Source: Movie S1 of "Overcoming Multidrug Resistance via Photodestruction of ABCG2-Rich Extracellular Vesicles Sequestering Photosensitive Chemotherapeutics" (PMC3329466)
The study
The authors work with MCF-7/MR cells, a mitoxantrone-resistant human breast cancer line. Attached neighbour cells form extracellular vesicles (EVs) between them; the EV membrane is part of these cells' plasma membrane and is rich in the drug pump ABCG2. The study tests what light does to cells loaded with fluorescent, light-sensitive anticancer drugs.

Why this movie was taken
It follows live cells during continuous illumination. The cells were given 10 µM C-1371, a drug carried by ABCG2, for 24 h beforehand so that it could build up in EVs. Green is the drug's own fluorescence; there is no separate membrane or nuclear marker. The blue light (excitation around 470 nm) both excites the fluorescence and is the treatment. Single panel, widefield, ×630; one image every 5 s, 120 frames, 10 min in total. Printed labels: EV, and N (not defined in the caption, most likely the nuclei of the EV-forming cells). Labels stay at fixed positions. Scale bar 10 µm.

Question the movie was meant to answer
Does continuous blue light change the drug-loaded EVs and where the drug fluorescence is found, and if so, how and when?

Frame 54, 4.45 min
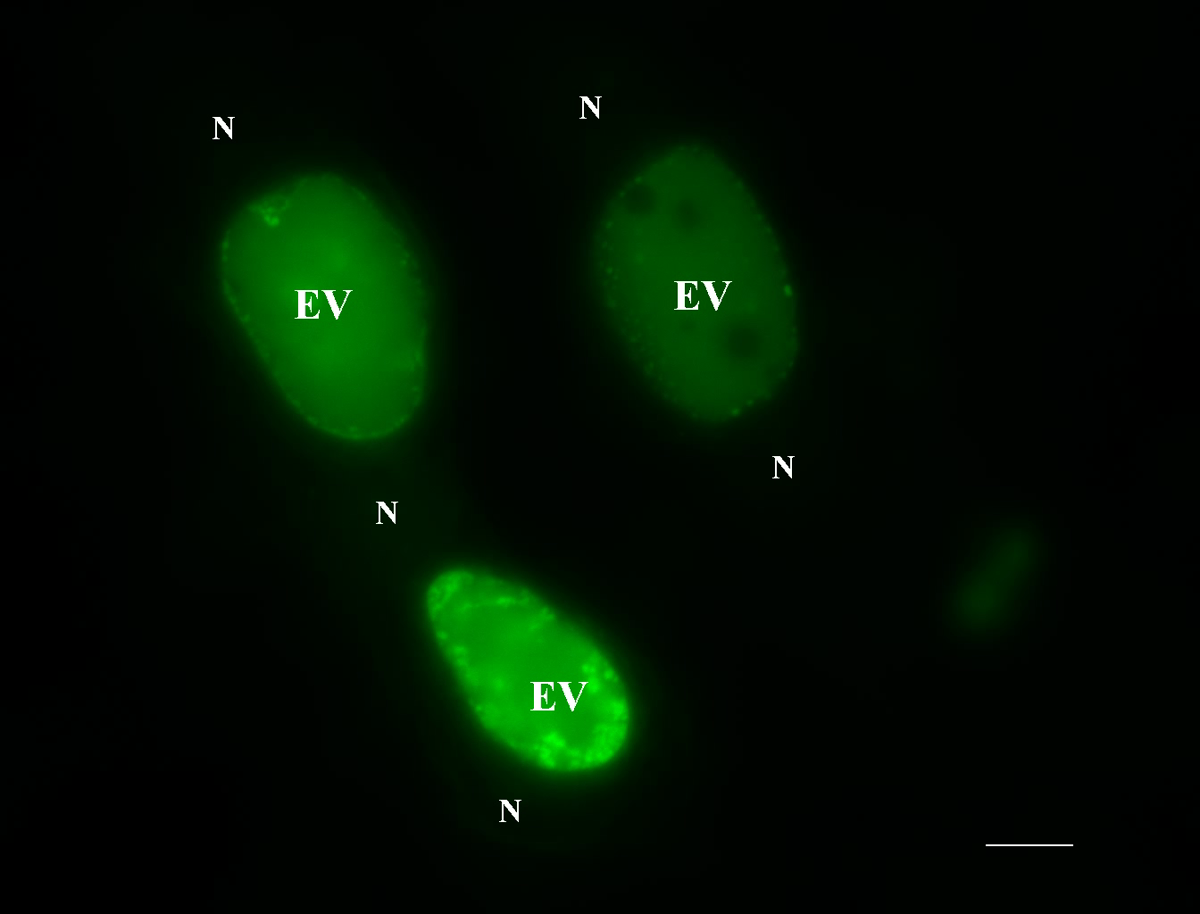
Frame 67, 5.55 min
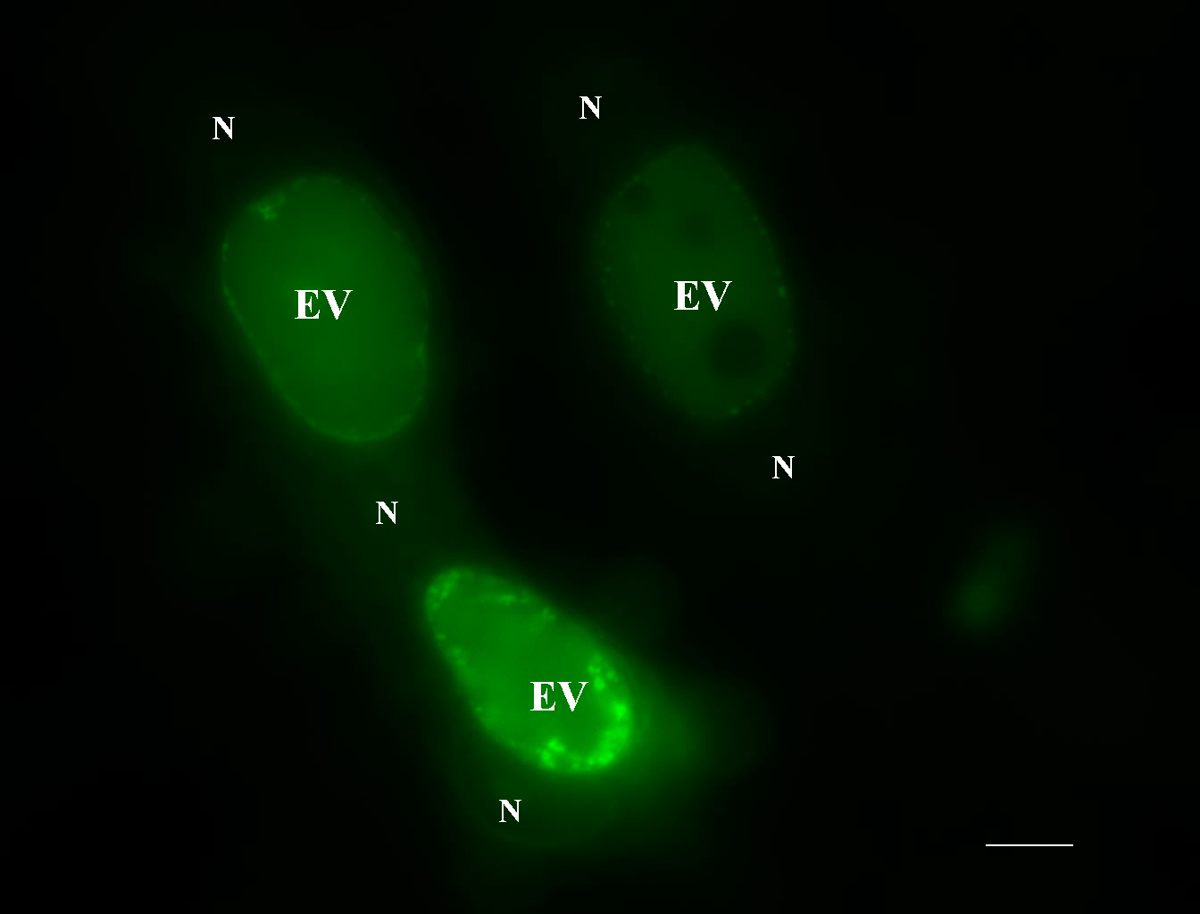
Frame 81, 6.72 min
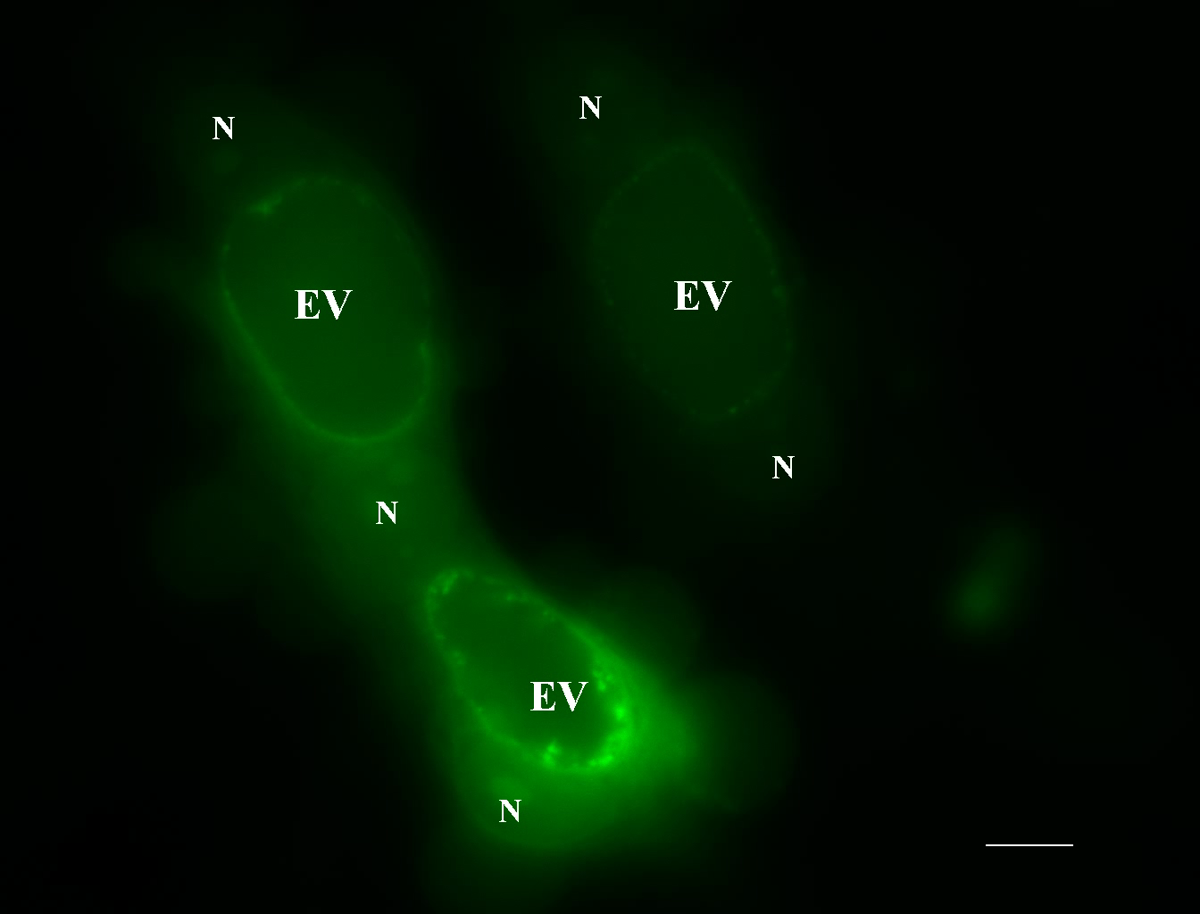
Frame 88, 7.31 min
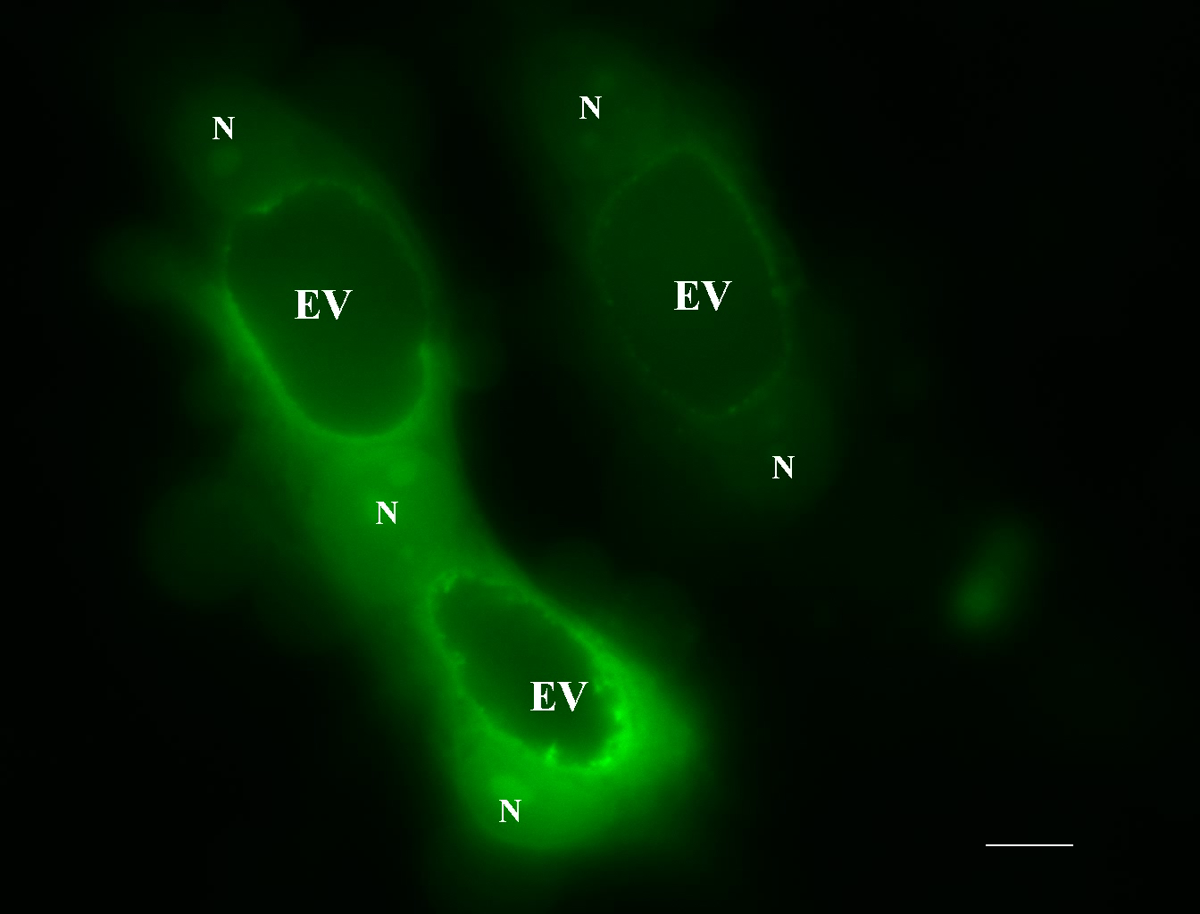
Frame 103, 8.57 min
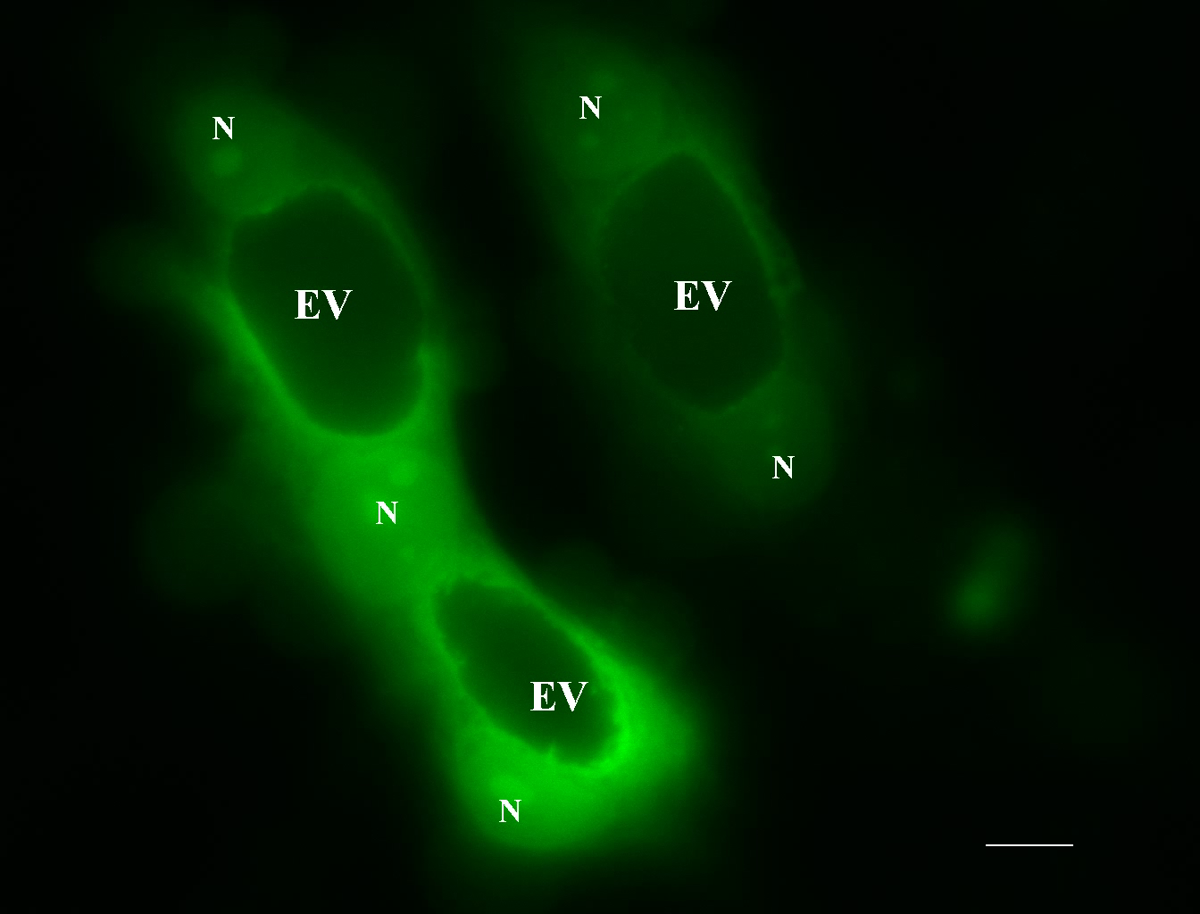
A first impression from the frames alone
Leakage is polarised: one end of the same vesicle appears to fail first. Frames: cytoplasm outside the broad end brightens abruptly at about 5.0-5.1 min. The cell at the narrow end, shared with the larger left vesicle, rises gradually and becomes bright mainly between about 6.5 and 7.3 min. Both cells border the same lumen, so lumen drug content and light dose are nearly matched. Inference: the barrier facing one cell fails before the other, through a cell-specific difference in membrane, ABCG2 density, antioxidants or ATP, or through a local defect. If so, the lumen is a shared risk but failure is set by each bordering cell. Thicker cytoplasm at the broad end, or drug crossing between cells, could also contribute.

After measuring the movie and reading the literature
Shared drug pocket can burst into one cell
When light broke drug-filled pockets lying between two cancer cells, the drug flooded one of the two labelled cells first in four of five pockets that could be scored, and in two of them, both in one movie, it stayed almost entirely in that cell.

What cannot be tested comes first: no movie marks membranes, so who borders each pocket rests on the authors' labels, and the cause of any asymmetry is open.

MCF-7/MR cells trap drug in sealed pockets between neighbours, and the paper shows that blue light ruptures them. The question here is which neighbour receives the drug.

In Movie S1 the broad-end cell of the brightest pocket brightens abruptly. Its tip reads 14, 24, 48 at frames 60-62, while debris stays at 30-31 and the lumen falls; the field does not move. The step survives every reference tried. The second half of the first reading is weaker. A faint rise starts in both cells at frames 58-60. The narrow-end surge is largely field-wide, and measured against unrelated cells the narrow-end cell shows no rise of its own. Because it also borders another pocket, S1 shows one cell failing abruptly but not a separate, later failure of the other wall. Blebs swell from the broad-end cell in the same frame, so wall failure and wider damage to that cell may be one event.

The other movies carry the broader point. In S2 one cell passes 1.5-fold 14-16 frames before the other. In S4, with topotecan, two of two pockets fill one labelled cell: 201 and 164 above background round the receiving nuclei, 2.3 and 5.2 round the partners. The latter small gain slightly exceeds that of a third cell (1.6), so a trace of transfer or glare is possible. Overall one cell was first in 4 of 5 scorable pockets and near-exclusive in 2 of 5, both from a single movie. The right pocket of S1 was near-symmetric, and its left pocket could not be scored.

The best reading is that one wall gives way first. Geometry may decide which: the filled cell faces 53-75% of one S4 pocket, but only 39-56% of the other, so wall area is not a clear answer. ABCG2 density, antioxidants and ATP were not measured.

The paper describes leakage into the EV-forming cells and explains timing between pockets, not between the two sides of one. Its Figure 8f shows one unloaded nucleus beside each pocket, without comment that I found. The nearest paper opened, a highlight on bile canaliculi, reports apical rupture in individual hepatocytes.

Next: membrane marker and confocal wall area before illumination, then many pockets scored for one- or two-sided release.

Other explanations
1. Geometry (receiver owns more wall) as the cause of the asymmetry: about 45%; compatible with one-sided failure. S4 filled cell faces 53-75% of the ring of EV1 but 39-56% of EV2, depending on gap and threshold. So it clearly favours geometry for EV1 only. Two-dimensional estimate; wall above and below is unseen.
2. S4 EVs lie inside the filled cell, so the other cell is not a partner: about 20%. For: cytoplasm wraps part of each EV. Against: roughly 25-60% of each ring stays dark; authors label two nuclei; EVs form between attached cells.
3. In S1, damage to the broad-end cell as a whole, with blebbing, rather than its EV wall alone: about 25%. For: blebs in the same frame. Against: lumen falls then, and lower cytoplasm rises too. They may be one event.
4. Display scaling or drift: about 3% for the S1 step; it does inflate the later surge.
5. Transfer from first cell to second, or supply from the left EV: about 40% for the S1 narrow-end rise, which does not exceed the rise in unrelated cells. S4 shows at most a trace over about 6-9 min.
6. Glare: explains part of the weak early rise, not the step.

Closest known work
Nearest: PMC6341458 (opened; a highlight of Ghallab et al. 2018, original not opened). After bile-duct ligation in mice, apical membranes rupture in individual, dispersed hepatocytes. Same: a shared lumen fails through single bordering cells. Differs: bile overload in liver over 1-3 days, not photodamage in cultured cancer cells.
PMC3329466 (opened, source): leakage reported, one-sidedness not remarked on.
PMC3025911 (opened, passages): EVs are bile-canaliculus-like lumens sealed by tight junctions; no photodestruction found in those passages.
PMC4685267, PMC7793540 (not opened): photochemical release from endosomes within one cell.
Left as new: the order of filling, and in 2 EVs near-exclusive filling, of two cells round a photodamaged EV.

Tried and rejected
Drift and display scaling as cause of the S1 step: rejected. Unrelated cells as a second reference: the step survives, the narrow-end cell's separate late rise does not. S1 left EV: ring onsets 66-68 below versus 75-79 above, but its lower cell also borders the bright EV, so not scored. S1 right EV: 73-75 above versus 77-80 below, scored as symmetric. Wall share in S4: favours geometry in EV1, undecided in EV2. S3: no drug in EVs. Eight searches run; none returned light-induced one-sided lumen failure, but they match titles and abstracts only.

